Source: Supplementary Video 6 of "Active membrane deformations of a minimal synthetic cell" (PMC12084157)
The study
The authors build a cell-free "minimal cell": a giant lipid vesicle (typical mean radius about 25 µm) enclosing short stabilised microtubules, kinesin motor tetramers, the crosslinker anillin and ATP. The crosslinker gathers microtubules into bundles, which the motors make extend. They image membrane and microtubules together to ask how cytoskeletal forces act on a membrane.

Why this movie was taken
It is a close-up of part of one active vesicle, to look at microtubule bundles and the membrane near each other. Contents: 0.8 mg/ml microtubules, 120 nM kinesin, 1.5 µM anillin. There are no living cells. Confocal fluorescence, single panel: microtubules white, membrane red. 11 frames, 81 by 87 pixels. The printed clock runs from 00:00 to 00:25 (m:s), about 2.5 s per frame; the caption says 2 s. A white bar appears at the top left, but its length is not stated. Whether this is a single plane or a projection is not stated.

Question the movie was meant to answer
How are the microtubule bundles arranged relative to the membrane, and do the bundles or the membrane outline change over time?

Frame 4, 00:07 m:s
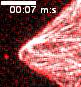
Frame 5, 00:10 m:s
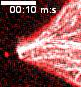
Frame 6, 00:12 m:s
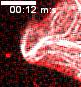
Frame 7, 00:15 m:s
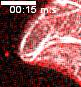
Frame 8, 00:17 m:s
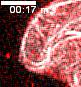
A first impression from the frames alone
The bundle tip reverses its turn: a short hook toward the lower flank is replaced in one interval by a long arm toward the upper flank. Seen: at 00:10 the core ends against the apex in a hook about 4 µm long pointing to the lower flank. At 00:12 the hook is gone, the core runs to the lower corner, and an arm of about 15 µm turns the opposite way. The arm reaches about 27 µm by 00:15. Established: single kinesin-1 gliding is about 1 µm/s, so these gains are too quick for simple elongation unless sliding adds up over many filaments. Inference: plain end-on buckling should enlarge the existing hook, not reverse it. The arm may be a different bundle, perhaps the thin strand that curved round the apex at 00:07, onto which the core zipped. Or the core may have snapped through from one bent state to another, releasing stored bending. The notes treat this as one folding bundle and do not address the reversal.

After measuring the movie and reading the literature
Bundle tip appears to flip; cause unresolved
In one event, a microtubule bundle pushing out the wall of an artificial cell seems to change its bent tip from pointing down to pointing up within one 2.5-second frame, but the image flattens depth and the individual strands cannot be followed, so why it does so is not known.

What is missing comes first. No depth information was found for 00:10 or 00:12, strands cannot be followed between frames, and local roll of the protrusion was not measured. The cause of the reversal is therefore untested, and everything below rests on one event in one vesicle.

The observation holds in the flat image. At 00:10 a bright hook of about 6 µm runs down the front wall of the cone. At 00:12 an arm of about 18 µm runs up it, and at 00:15 the arm is about 25 µm (hand-traced). The movie is a crop of Video 1, frames 72 to 82, which is captioned a confocal projection. On Video 1's scale the movie's bar is 20 µm; the caption of Fig. 3c says 5 µm.

Two details soften the word reversal. The hook and the lower arm lie on almost the same piece of wall; the core meets it at the upper end in one frame and the lower end in the next. And membrane with few microtubules already stands about 6 µm above the tip at 00:10.

Video 4 holds a rotating reconstruction matching main frame 8, 00:17. There core and arm form a U tilted roughly 47 degrees out of the image. Apparent hook size thus depends on viewing direction at that moment. It is later than the reversal, however, and turning about its vertical axis cannot exchange up and down, so it does not explain the flip.

My leading account, 40%, is a pre-bent bundle opening into a tilted loop whose junction moves along the wall. Several measurements go against it: core plus bend grows from 42 to 54 to 66 µm without a matching loss of core, the arm is dimmer than the hook, and the tilt fit misses one point by 5 px. These favour recruitment of, or zipping to, another strand (30%). Snap-through (10%) is weakened because the arm continues to grow. The speed argument does not choose between them.

Within Video 1, three other tips turn into loops without a resolvable reversal, and in a fourth the hook enlarges in the same sense, as plain buckling would. So 0 of 4 comparison events repeat it, and no independent vesicle was tested.

The paper calls the event buckling and its figure skips 00:12 and 00:15. Fig. 2, supplementary figure pages and four videos remain unopened. Bending and merging of kinesin bundles are known without a membrane. What is left is a small, real detail of known behaviour with its mechanism open.

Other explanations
1. Core zips onto, or splits into, a different strand, about 30%. FOR: a thin strand rounds the apex at 00:05-00:07, doubled strands at the base at 00:15-00:17; dimmer arm; total visible length grows. AGAINST: no moving Y-junction is caught; the limbs look continuous at 00:17, which a completed zip would also give. Strand identity untested.
2. Local roll of the protrusion showing the same hook from another side, about 12%. FOR: tilted loop at 00:17. AGAINST: by eye the top tether and right-hand corners stay put over Video 1 frames 75-78, which speaks only against a whole-vesicle half-turn; the bend also lengthens.
3. Elastic snap-through, about 10%. FOR: change within one interval. AGAINST: the arm keeps growing, 18 to 25 µm, in the next interval, and total length is not conserved. Bending energy and sub-frame dynamics untested.
4. Planes of a stack taken at different moments, about 5% as sole cause. AGAINST: the upward bend persists at 00:15 and 00:17. Stack timing is not stated in what I read.
About 3% left for something else.
Speed: the arm tip is about 11 µm higher than the hook's upper end after 2.5 s, roughly 4 µm/s, against about 1 µm/s reported for clusters along the membrane. It is projected and may mix rigid motion, tilt and many filaments, so it does not discriminate.

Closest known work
Nearest outside paper opened: PMC9730755 (passages): isolated kinesin-driven microtubule bundles bend, buckle, merge by sliding and disassemble. Same kind of bundle behaviour; no membrane and no protrusion.
PMC12084157 (source, opened in passages): same event, called buckling; the sense of the hook and its depth are not discussed in what I read.
PMC8668962 (opened in passages): simulated self-propelled filaments in a deformable vesicle form rings, caps and protrusions; no hook reversal in those passages.
Search openings only: PMC13475500 (theory of filament loops in vesicles, continuous and discontinuous transitions), PMC7680900 (fascin-actin bundles in vesicles).
Left as new: one described instance of an apparent change of bend direction at a membrane tip, mechanism unknown.

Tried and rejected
Noise, splicing, repeated frames: rejected. Planar loop: not supported at 00:17, untested at 00:10-00:12. Whole-vesicle half-turn: disfavoured by eye. Fixed-length loop: disfavoured by 42, 54, 66 µm, subject to cropping, depth and hand tracing. Other reversals in Video 1: none resolved in 4 events, one of which (frames 86-88) enlarges its hook in the same sense. Withdrawn from my first draft: a title calling the reversal partly a projection effect, and 60% for the leading account.

